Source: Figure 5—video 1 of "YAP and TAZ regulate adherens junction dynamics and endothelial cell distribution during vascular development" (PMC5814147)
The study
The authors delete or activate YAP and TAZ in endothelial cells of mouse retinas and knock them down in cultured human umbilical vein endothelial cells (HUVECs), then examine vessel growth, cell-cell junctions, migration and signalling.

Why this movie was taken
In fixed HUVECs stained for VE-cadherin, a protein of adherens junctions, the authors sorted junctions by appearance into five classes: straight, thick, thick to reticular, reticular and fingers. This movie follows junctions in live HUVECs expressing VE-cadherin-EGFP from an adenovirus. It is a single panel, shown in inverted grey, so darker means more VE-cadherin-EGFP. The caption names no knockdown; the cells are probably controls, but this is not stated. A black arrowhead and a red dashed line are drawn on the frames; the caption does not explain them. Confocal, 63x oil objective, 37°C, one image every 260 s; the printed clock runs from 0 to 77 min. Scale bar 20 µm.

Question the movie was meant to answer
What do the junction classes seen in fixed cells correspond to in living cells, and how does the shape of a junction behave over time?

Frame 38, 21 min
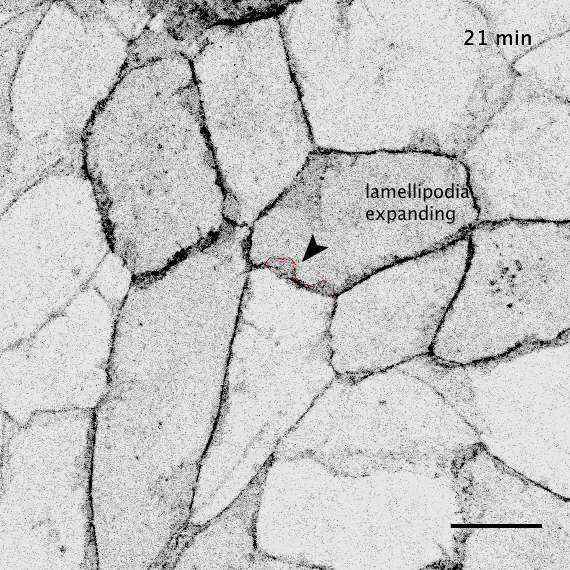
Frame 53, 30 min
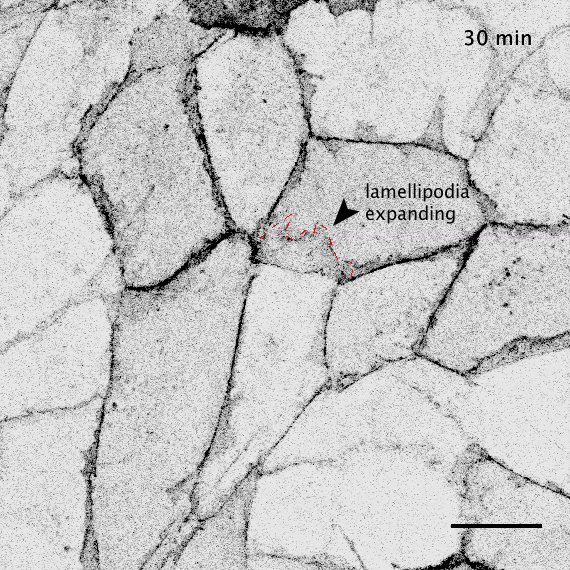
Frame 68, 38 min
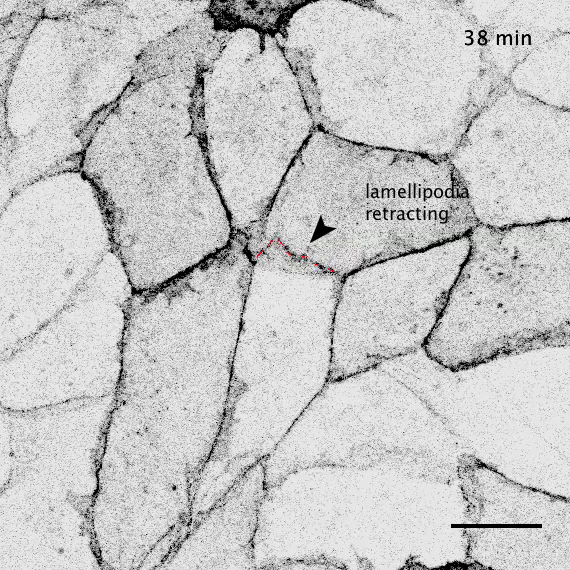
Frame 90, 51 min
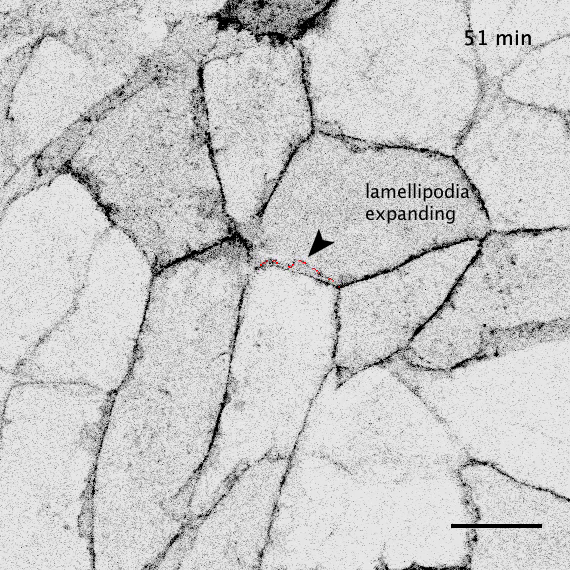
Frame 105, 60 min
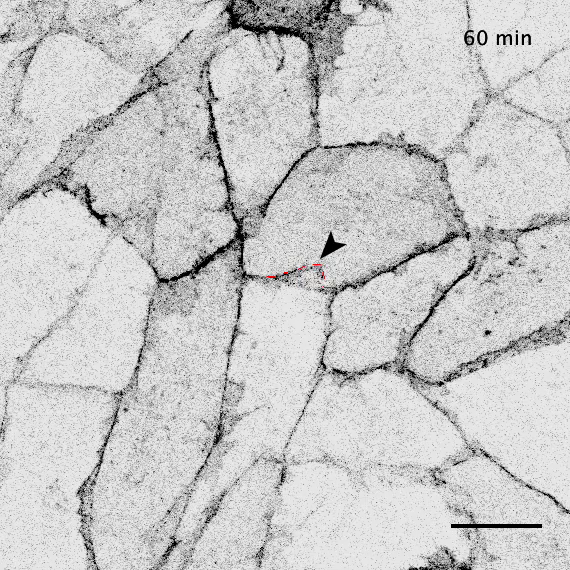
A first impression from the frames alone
Neighbour exchange stalls at a VE-cadherin-rich vertex overlap before it resolves. Seen: the upper-middle/tall contact shrinks from about 10 µm at 8 min to about 4 µm by 21 min. It then stays short for roughly 30 min while a dense triangular VE-cadherin patch sits at the top of the tall cell. The dark-arrowed contact appears by about 64 min and lengthens to about 10 µm by 77 min. Established: cell intercalation commonly passes through a four-cell vertex. Inference: the overlap patch may hold the vertex sealed, or the stall may last until a lamellipodium bridges the dark and arrowed cells, making resolution protrusion-driven and not purely contractile.

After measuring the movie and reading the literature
Cells swap neighbours after a slow, unsteady wait
In one neighbour swap in a living sheet of human vein cells, a cell-cell contact shrank, stayed short for roughly half an hour and was then replaced by a new contact, and the adhesion-protein patch beside it was no more tied to the wait than to the times before and after it.

What cannot be tested here comes first. Whether a patch seals the vertex, or a protrusion resolves it, needs perturbation, two colours and many events. This movie gives one event, in one colour, every 260 s, and there is no second movie.

The neighbour exchange is real. The upper-middle and tall cells share a contact of about 10 µm at 8.7 min, it shortens, and from 56 min the dark and arrowed cells share a lengthening contact instead. Hand landmarks and a watershed segmentation agree on this in 6 of 6 late acquisitions. The clip has 19 real acquisitions and no splice or focus jump was seen.

The pause is less secure. Hand landmarks show a flat contact of about 4.2 µm from 26 to 47.7 min. The watershed gives a mean near 4.0 µm but a scatter from 0 to 7.6 µm, and at 43.3 min finds the contact gone for one frame. Overlapping membranes offer two edges to follow. What both methods support is a short or fluctuating contact for about half an hour before resolution, not a still four-cell vertex held for 30 min.

The proposed role of the VE-cadherin patch is not supported. The wedge exceeds cytoplasm background in 4 of 6 pause frames but also in 12 of 13 others. It is present at 13-21.7 min while the contact shrinks, absent at 30.3 and 34.7 min while the exchange remains unresolved, and at its maximum at 56.3 min when the new contact is already there. In its favour, it is nearly continuous over the movie, so timing alone cannot wholly exclude a holding role. Two single, by-eye comparisons also count against a special role: another exchange completed without an obvious wedge, and a short edge on the right lasted all 78 min although lamellipodia passed over it.

Protrusion-driven resolution remains open. Overlap beside the upper-middle/arrowed junction grows around resolution, but similar overlap at 30-39 min did not resolve it, and no bridge from dark to arrowed cell is visible.

The paper uses the movie to identify reticular junctions as junction-associated lamellipodia; I found no exchange described in the passages read or plotted in Figures 5 and 8. The nearest known work is lamellipodia-driven endothelial rearrangement in zebrafish and stalled exchanges of 15-40 min in fly epithelium. What is left is one further instance, in cultured endothelium, of a slow exchange with ordinary overlaps around it. Its cause is inferred, not shown.

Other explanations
(1) The overlap seals the vertex and causes the stall: about 8%. For: wedge in 4 of 6 pause frames, and nearly continuous over the movie (16 of 19). Against: absent at 30.3 and 34.7 min without resolution; present in 3 of 3 frames at 13-21.7 min while the contact shrinks; maximal at 56.3 min when the new contact exists. Timing alone cannot fully exclude it.

(2) A lamellipodium bridging dark and arrowed cells drives resolution: about 14%. For: overlap beside the upper-middle/arrowed junction grows at 47.7-60.7 min. Against: similar overlap at 30-39 min did not resolve it; lamellipodia at the right vertex at 8.7 and 56-61 min did not resolve that one; no dark-to-arrowed bridge is resolved. Not excluded.

(3) No true pause: slow, noisy shortening made to look flat by hidden edges, about 25% as a description (compatible with the best explanation). For: watershed scatter 0-7.6 µm in the pause; among hand data an exponential approach (AICc 1.2) fits as well as a hinge (2.1). Against: a straight decline fits the hand data worse (11.0).

(4) The exchange itself is an artefact: about 2%. Both methods find the new contact in 6 of 6 late frames.

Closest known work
Nearest: PMC6119192 (opened), zebrafish junction-based lamellipodia (VE-cadherin/F-actin, median 6 min) drive endothelial rearrangement by a ratchet. Same: overlapping VE-cadherin protrusions at remodelling junctions. Differs: in vivo junction elongation; no paused four-cell exchange in the passages read.

PMC11500814 (opened): vertex model citing fly vertices shared by four or more cells lasting up to 15-40 min and stalling exchange, often reversibly. Same: wait of similar length. Differs: epithelium, no cadherin overlap.

PMC8211246 (opened): modelled T1 delay; short edges as proxy for multi-fold vertices.
PMC6894751 (opened): fly Sidekick; notes quartets meeting for several frames and back-and-forth swaps over very short interfaces.
PMC5738342, PMC7815704 (opened): JAIL in HUVECs form VE-cadherin plaques; lateral JAIL allow relative cell displacement. No vertex-exchange passage matched.
PMC8380458 (opened): Rasip1 and endothelial tricellular junctions. PMC7411154 (opened): Coronin 1B and JAIL.

Left as new: only one filmed instance of a slow exchange in a cultured endothelial monolayer with overlaps at the vertex.

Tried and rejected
First wedge window and small ROIs were contaminated by adjoining ridges at 39-43 min; replaced by a ridge-excluded score with a cytoplasm null, which changed my reading: the wedge is above background in 16 of 19 frames, so 'comes and goes' is replaced by 'not specific to the pause'. That score's placement still relies on hand landmarks. The side-of-vertex overlap score was dropped because it missed the overlap visible at 52-56 min. The flat 22-min plateau, kept in my first draft, is withdrawn as a firm claim because the watershed did not reproduce it. Watershed limits: it follows one edge of an overlap, and overstates the late contact compared with landmarks (~17.5 against 11.2 µm). The left exchange and right vertex were not segmented automatically. Literature searches found no direct match for a paused endothelial T1; title/abstract search only, so weak evidence of absence.

